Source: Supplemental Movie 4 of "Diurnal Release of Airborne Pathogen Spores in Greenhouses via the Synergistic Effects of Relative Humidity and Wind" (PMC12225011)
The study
The authors examine how relative humidity and wind affect the spores of Corynespora cassiicola, the fungus that causes cucumber target leaf spot. They film spores under a microscope while the air dries, measure how strongly spores are connected, and test dispersal in a wind tunnel. They also film several other fungi for comparison.

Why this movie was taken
It is one of the comparison films and shows Curvularia lunata, which bears a cluster of conidia (spores) at the apex of a conidiophore (spore-bearing stalk). It is a single-panel optical microscope view with no fluorescent marker. Relative humidity is lowered during filming. For C. cassiicola, this was done by adding calcium chloride desiccant to a small acrylic chamber holding the culture; the same set-up is likely here but is not stated. Red circles are drawn on two clusters; their meaning is not explained. No clock, humidity readout or scale bar is visible in the frames supplied, and the frame interval is not given.

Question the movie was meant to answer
What, if anything, happens to the conidia and conidiophores of this fungus as relative humidity falls?

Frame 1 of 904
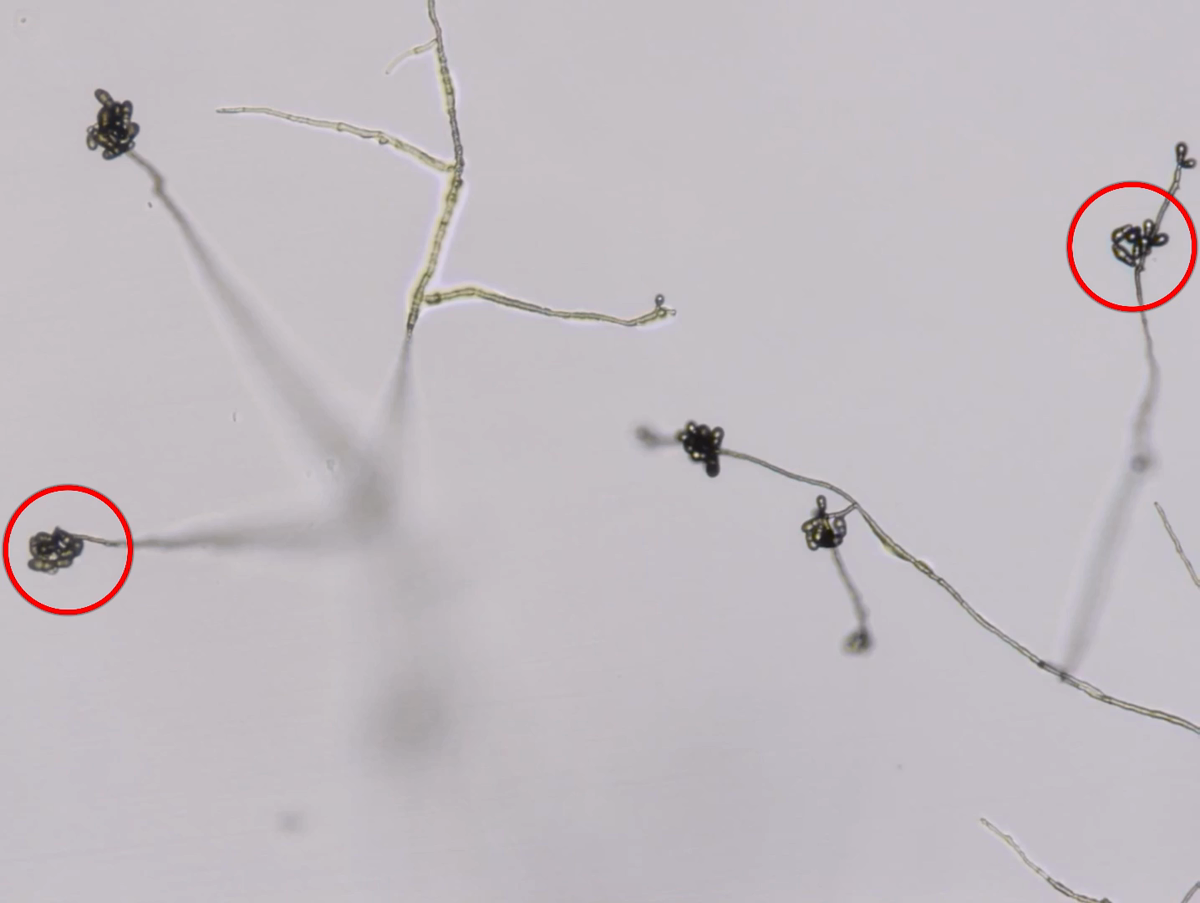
Curvularia lunata holds its spores in the air on conidiophores, stiff septate stalks that rise from the mycelium. In this genus the stalk tip makes a conidium through a small pore in its wall, then regrows beside that pore and makes another, so thick-walled, melanised conidia crowd around the apex, each held by a narrow scar-like base. That crowding is visible here: dark, rounded-to-oblong conidia form compact heads, while the stalks and hyphae are paler. Beyond some heads a stalk appears to continue to a second, smaller group, probably because growth resumed after a bout of sporulation, although overlapping stalks could look the same. Several stalks blur along their length because they climb through the air, out of the focal plane.

The experiment asks what drying does to this architecture. Walls lose water and shrink as humidity falls; if they shrink unevenly, a stalk can bend or twist, as in some other airborne fungi, and shear could loosen the spore attachments. Alternatively, rigid walls could resist drying, leaving release to wind.

At the start the heads are intact, including both circled ones, with no clearly detached conidia nearby, and most in-focus stalks look smooth and uncollapsed. One frame cannot show motion or hydration, so this is the baseline.

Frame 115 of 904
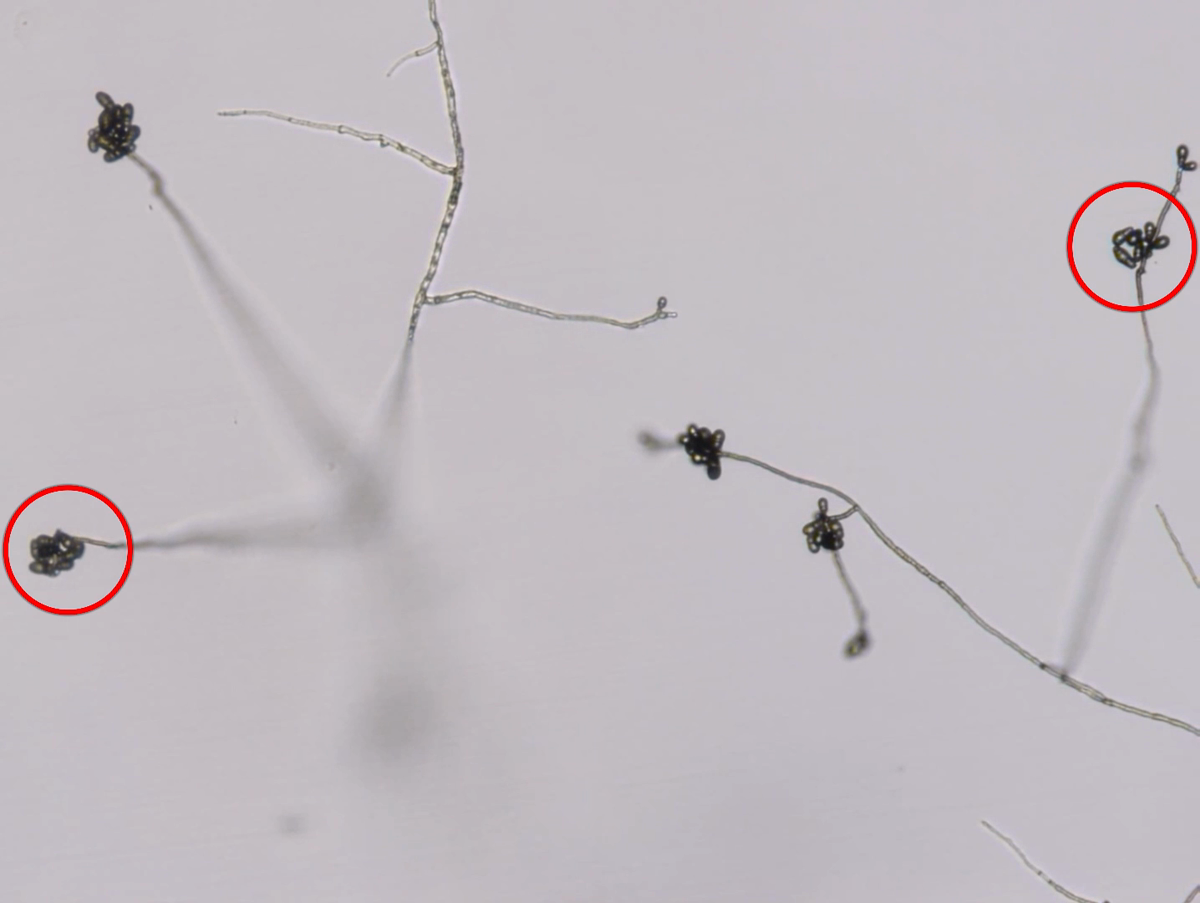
The hyphae respond to drying most strongly, while the spore heads largely hold. Early on, the branched hypha near the two left-hand heads loses its broad, glowing outline and looks narrower. Alternating pale and dark stretches then stand out along it. Most of this is over by about the middle of the interval, with little change afterwards. The hypha that bears the central heads loses a similar swollen-looking stretch.

The simplest explanation is that a thin water film on these walls evaporated, so light now bends more sharply at the wall and inside the cells. Water loss from the cells themselves, with cytoplasm retracting or gas entering some compartments, could add to the banding. The lower central head joins in: within about the first 15 frames a conidium on its side next to the short stalk is drawn inward and the clear space beside it closes, probably as trapped water evaporated and pulled the spore against its neighbours.

Both circled heads keep their conidia, and their in-focus stalks show no clear twist or bend beyond a drift shared by the whole field. The strongly blurred mass below the stalk junction shifts sideways more than that, so some aerial parts may already be leaning. No spore is visibly released, probably because the thicker, melanised walls deform less readily.

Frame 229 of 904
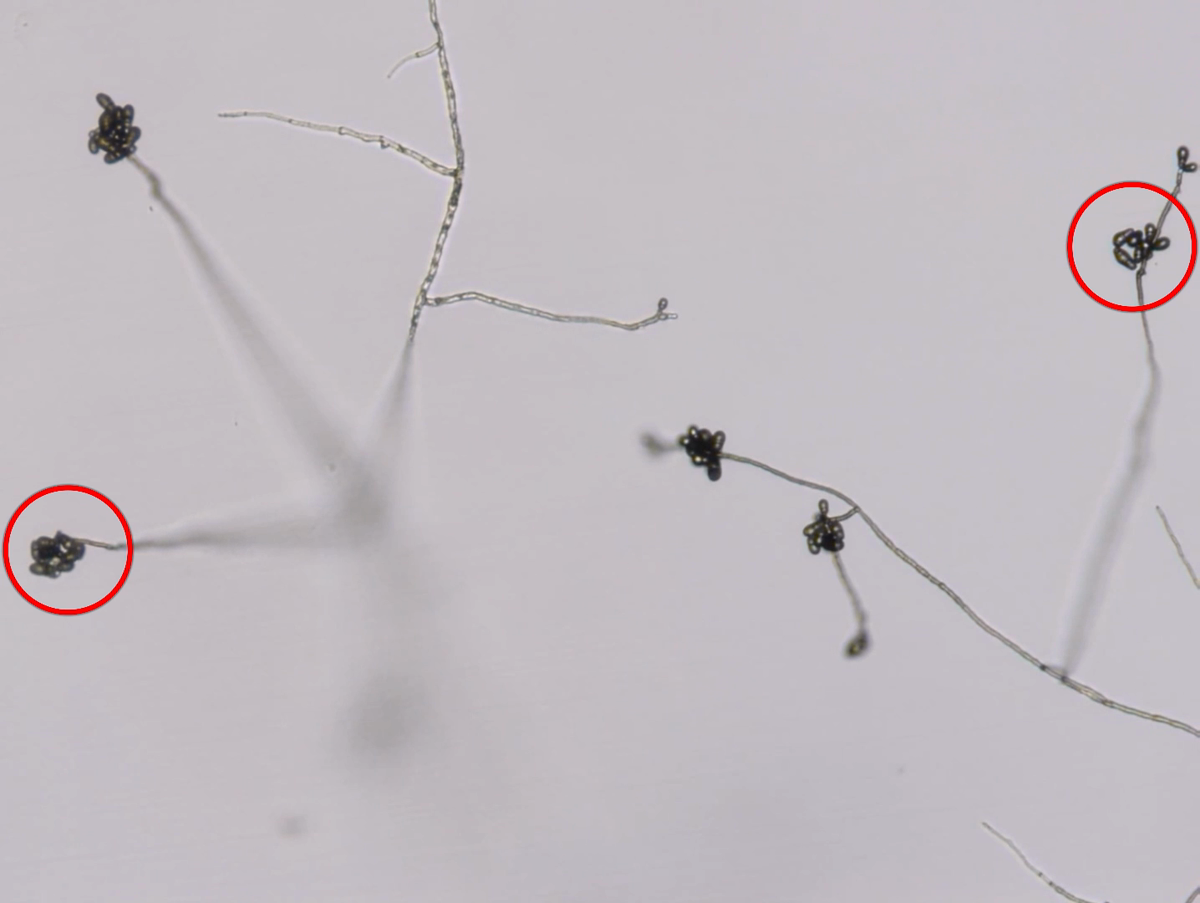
The fungus has settled into a quiet phase: its spore heads and in-focus stalks hold their form as drying presumably continues. Both circled heads keep the same arrangement of conidia, and their stalks neither twist nor collapse. The branched hypha keeps its banding with no clear further narrowing, so the earlier change was a brief early step. That fits loss of a limited surface water film better than steady cell shrinkage, although cells that had already lost water and stabilised would look similar.

The exception is subtle. A strongly defocused mass, probably another head or stalk tip, creeps sideways below the blurred stalk junction, and the small blurred group beyond one central head edges toward that head. Both move more than their in-focus neighbours. Slight leaning of aerial stalks as their walls lose water unevenly could do this, but a small focus or chamber shift could also displace blurred structures. No conidium visibly detaches, so any bending so far is too gentle to break the spore attachments.

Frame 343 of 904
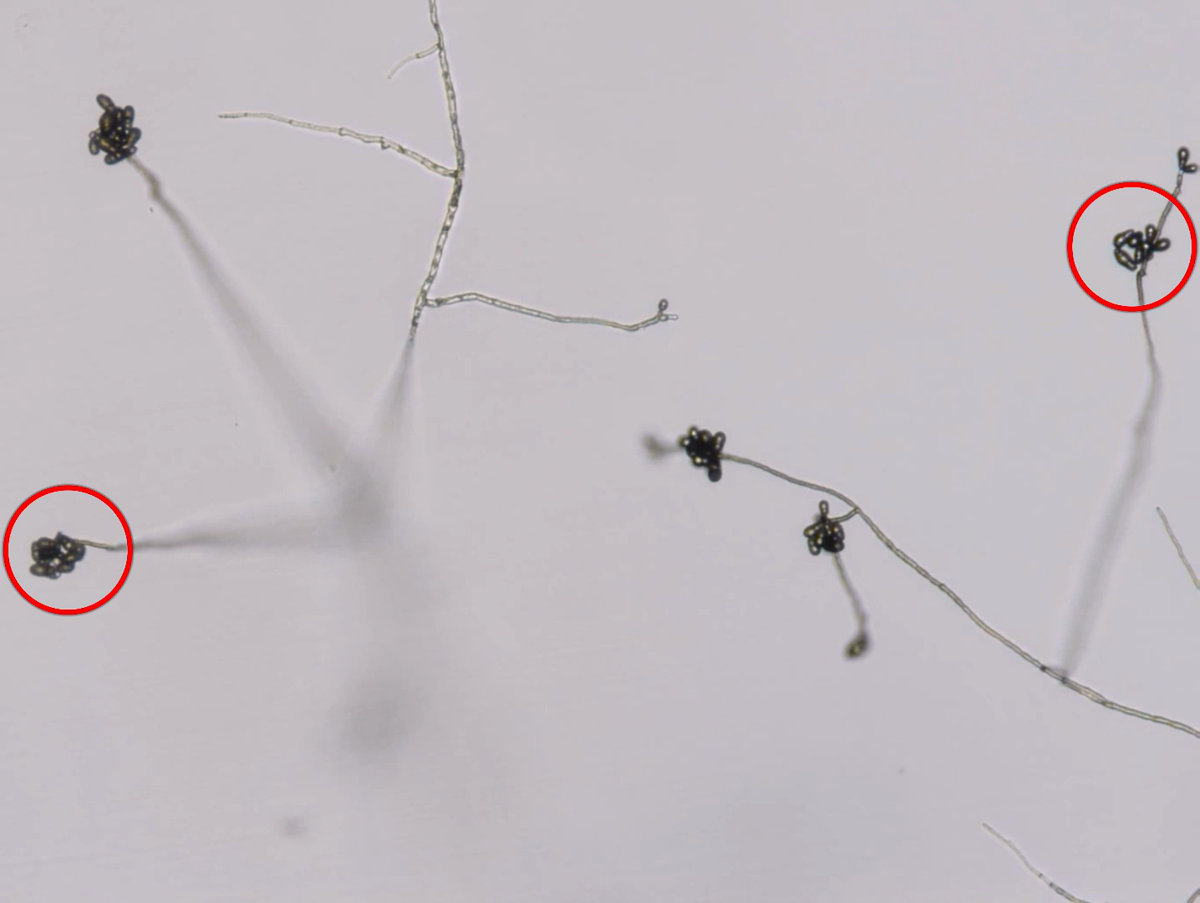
The fungus stays mechanically quiet: its conidia remain attached and its in-focus stalks keep their shape. Both circled heads keep the same spore arrangement, and the short bent stalk piece beside the left one neither straightens nor twists. The branched hypha also keeps its banding and width, so the early optical change has not developed into progressive collapse.

The blurred mass below the stalk junction still shifts slightly sideways, but the small blurred group near the central head now barely moves. This weakens the idea of general stalk leaning. One out-of-focus stalk may be relaxing slowly as its wall dries, or a slight focus change may be shifting its blur.

If humidity is still falling, these stalks either tolerate the water loss without buckling or have already equilibrated with the air. Without a humidity readout, the film cannot separate these, and holding on in still air does not show how firmly the conidia would resist wind.

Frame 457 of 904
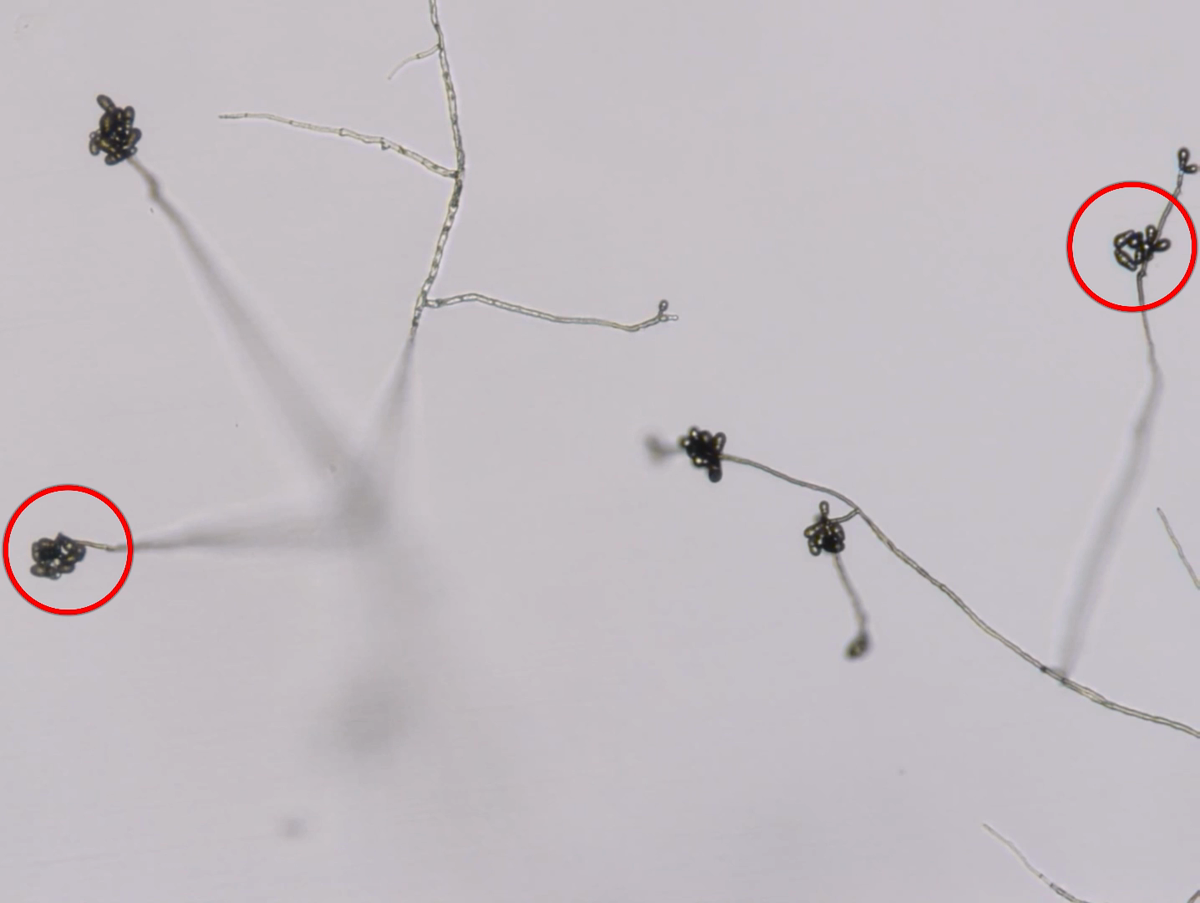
The spore heads stay intact, but the parts that carry them begin to yield. The stretch of hypha just below the junction that bears the central heads, smooth before, gradually gains pale and dark bands in the second half of this interval, as if its tube were starting to flatten or its contents to retract. The blurred lower part of the right circled head's stalk also bows sideways by roughly a fifth of a conidium's length, beyond the drift shared by the whole field. The blurred mass below the stalk junction creeps in the same slow way.

Both circled heads keep the same conidia in the same arrangement, the uncircled heads lose none, and the branched hypha keeps its early banding without narrowing further.

These slow, separate changes fit walls beginning to give as the cells behind them lose water, although a small focus change could exaggerate the motion of blurred parts; it would not band an in-focus hypha so locally. About halfway through the film, drying has thus produced slight deformation but no visible release. Stable heads do not prove the attachments are unchanged: they could weaken invisibly and give way only later or in wind.

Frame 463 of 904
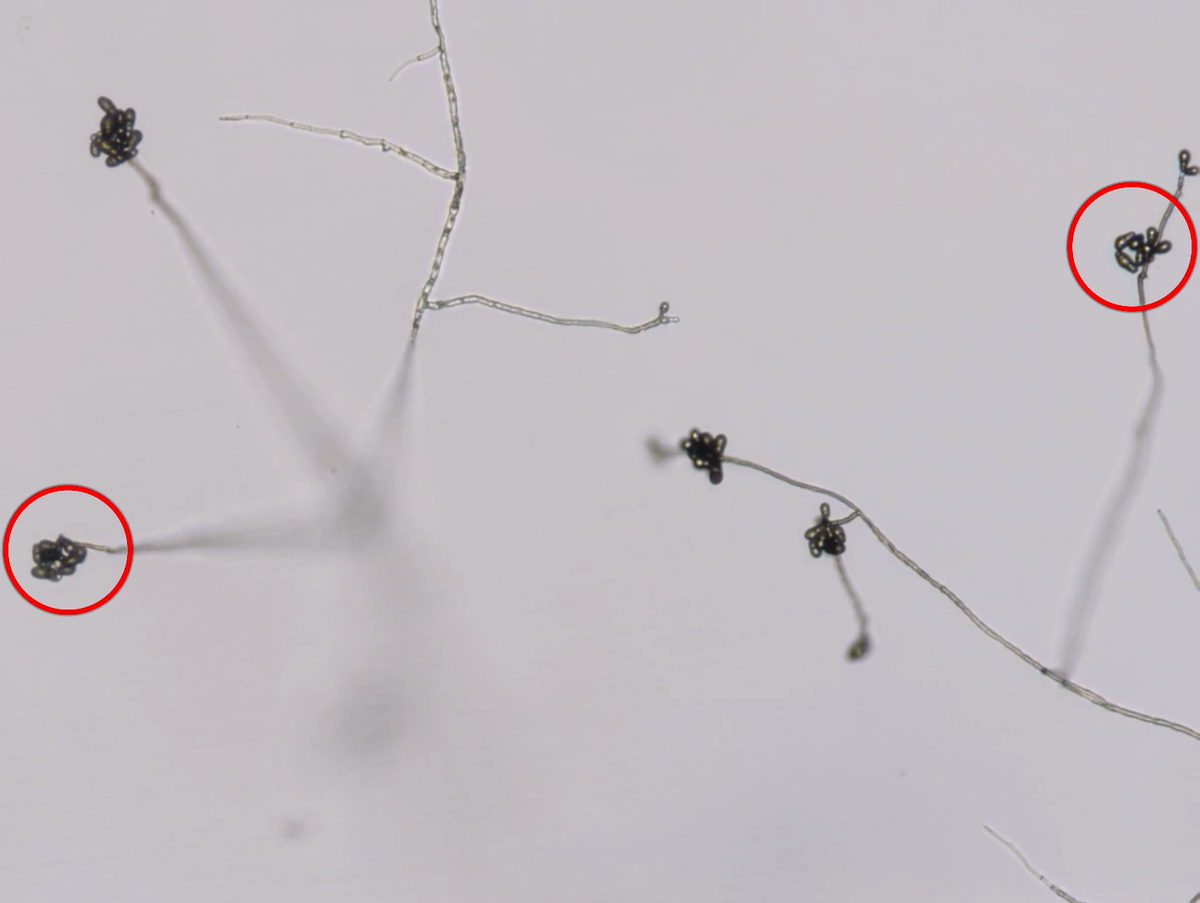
The fungus did not visibly change over this very short interval. Both circled heads and the central heads keep every resolvable conidium in place, the in-focus stalks hold their curves, and the branched hypha keeps its banding. The heads, stalks and hyphae shift very slightly together, which points to movement of the culture or chamber rather than bending of any one stalk. The blurred mass below the stalk junction shows no clear motion of its own beyond that shared shift.

Six frames are too few to test slow drying, so this adds little to the case for stiff or evenly shrinking walls. It does show that no stalk snapped, twisted or threw off a spore here, and that the heads stayed intact through a small jolt or drift, although such a gentle displacement says little about how firmly the conidia are attached.

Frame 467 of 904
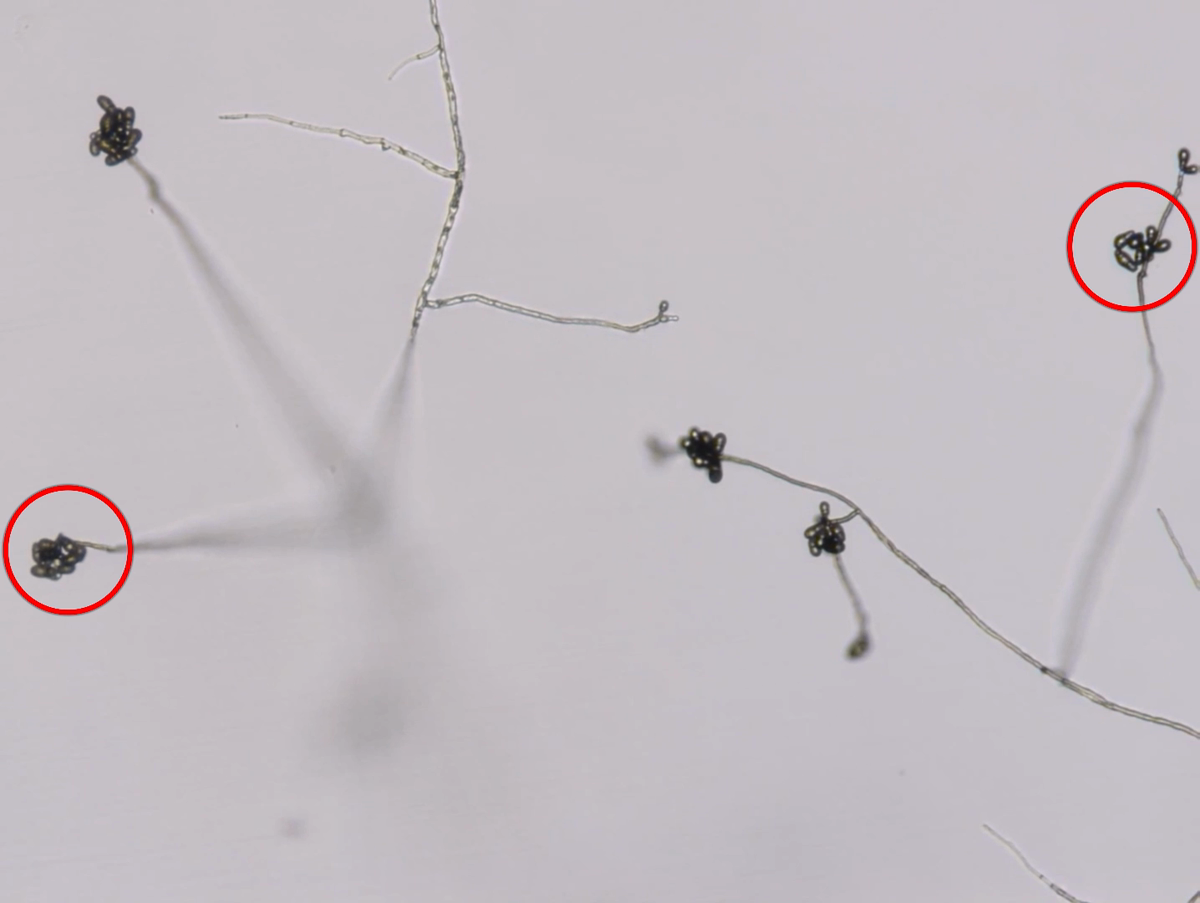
The fungus did not visibly change: across these four frames both circled heads and the central heads keep their conidia in the same arrangement, in-focus stalks keep their curves, and the branched hypha keeps its banding. All the sharp structures shift slightly together and then return, so this is a brief shake of the culture or chamber rather than stalks bending as their walls dry. That favours a jolt over the slow drift left open in the previous note.

The heads move with their stalks, without visible lag or swinging, and no spore comes loose. This says little about attachment strength, because shaking the whole culture gently puts far less load on the spore bases than wind drag on the heads probably would. The case for stalks that tolerate drying still rests on the longer intervals.

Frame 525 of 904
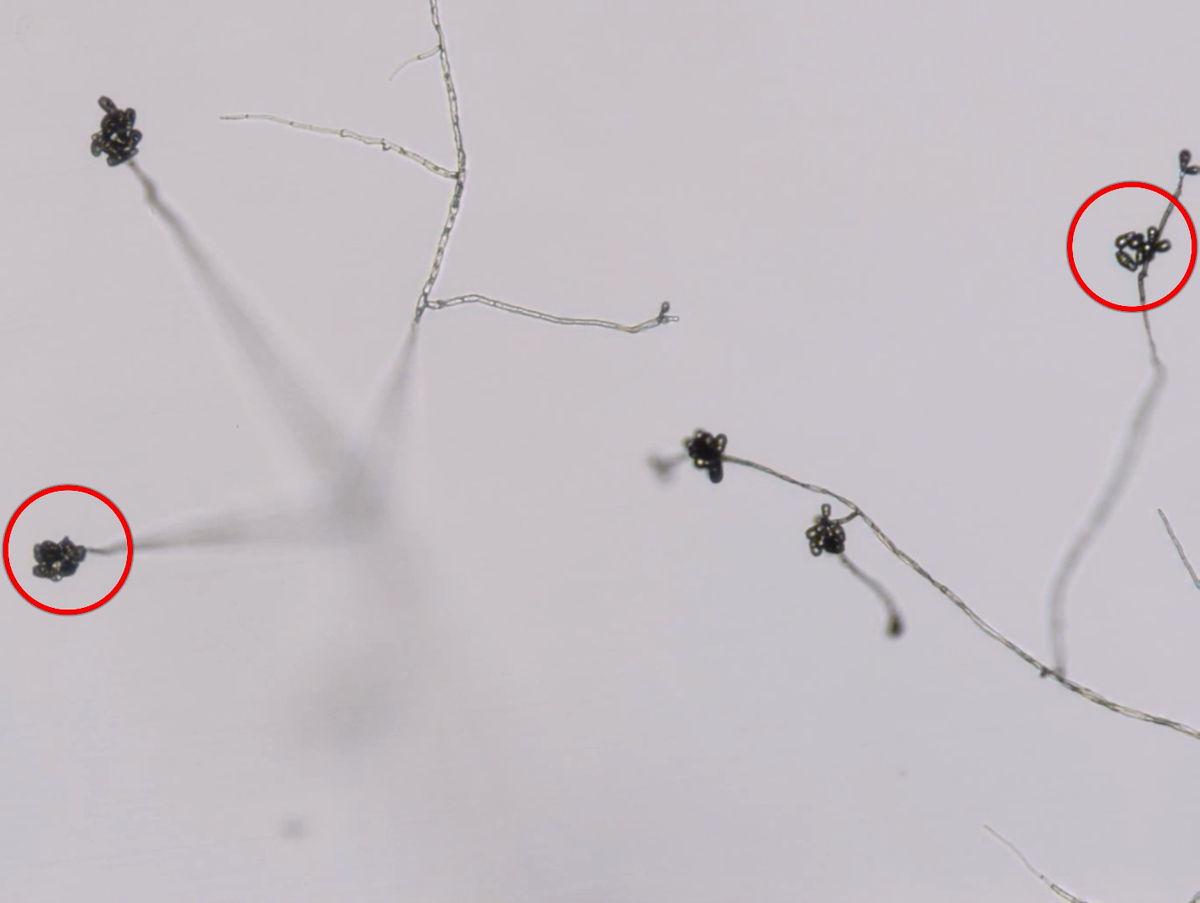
The fungus now visibly deforms, stalks first and spores soon after. Within a few frames of the last shake, the stalk extending beyond the lower central head bends and carries its small terminal spore group toward the main hypha, by between one and a half and two conidium lengths, fastest at first and nearly stopped by mid-interval. The stalk below the right circled head bows near its base by about one conidium length over the same period. The short stalk piece beside the left circled head changes angle and that head turns slightly. The hypha bearing the central heads becomes strongly banded, as if its tube were flattening or twisting.

From about the middle of the interval, conidia in the left circled head and the upper left head lose their glossy interiors and turn dark with small bright points, and the uncircled heads shrink slightly in outline. Their walls are probably wrinkling or caving in as water leaves, although gas bubbles inside could scatter light in the same way.

Movements in different directions cannot be a shared jolt. Probably the cells lost enough water for turgor to fall and their walls to shrink or buckle unevenly. Their start just after a shake suggests, without proving, that the chamber was handled and its air then dried faster.

No resolvable conidium separates yet, so the bending may strain the attachments but has not visibly broken them.

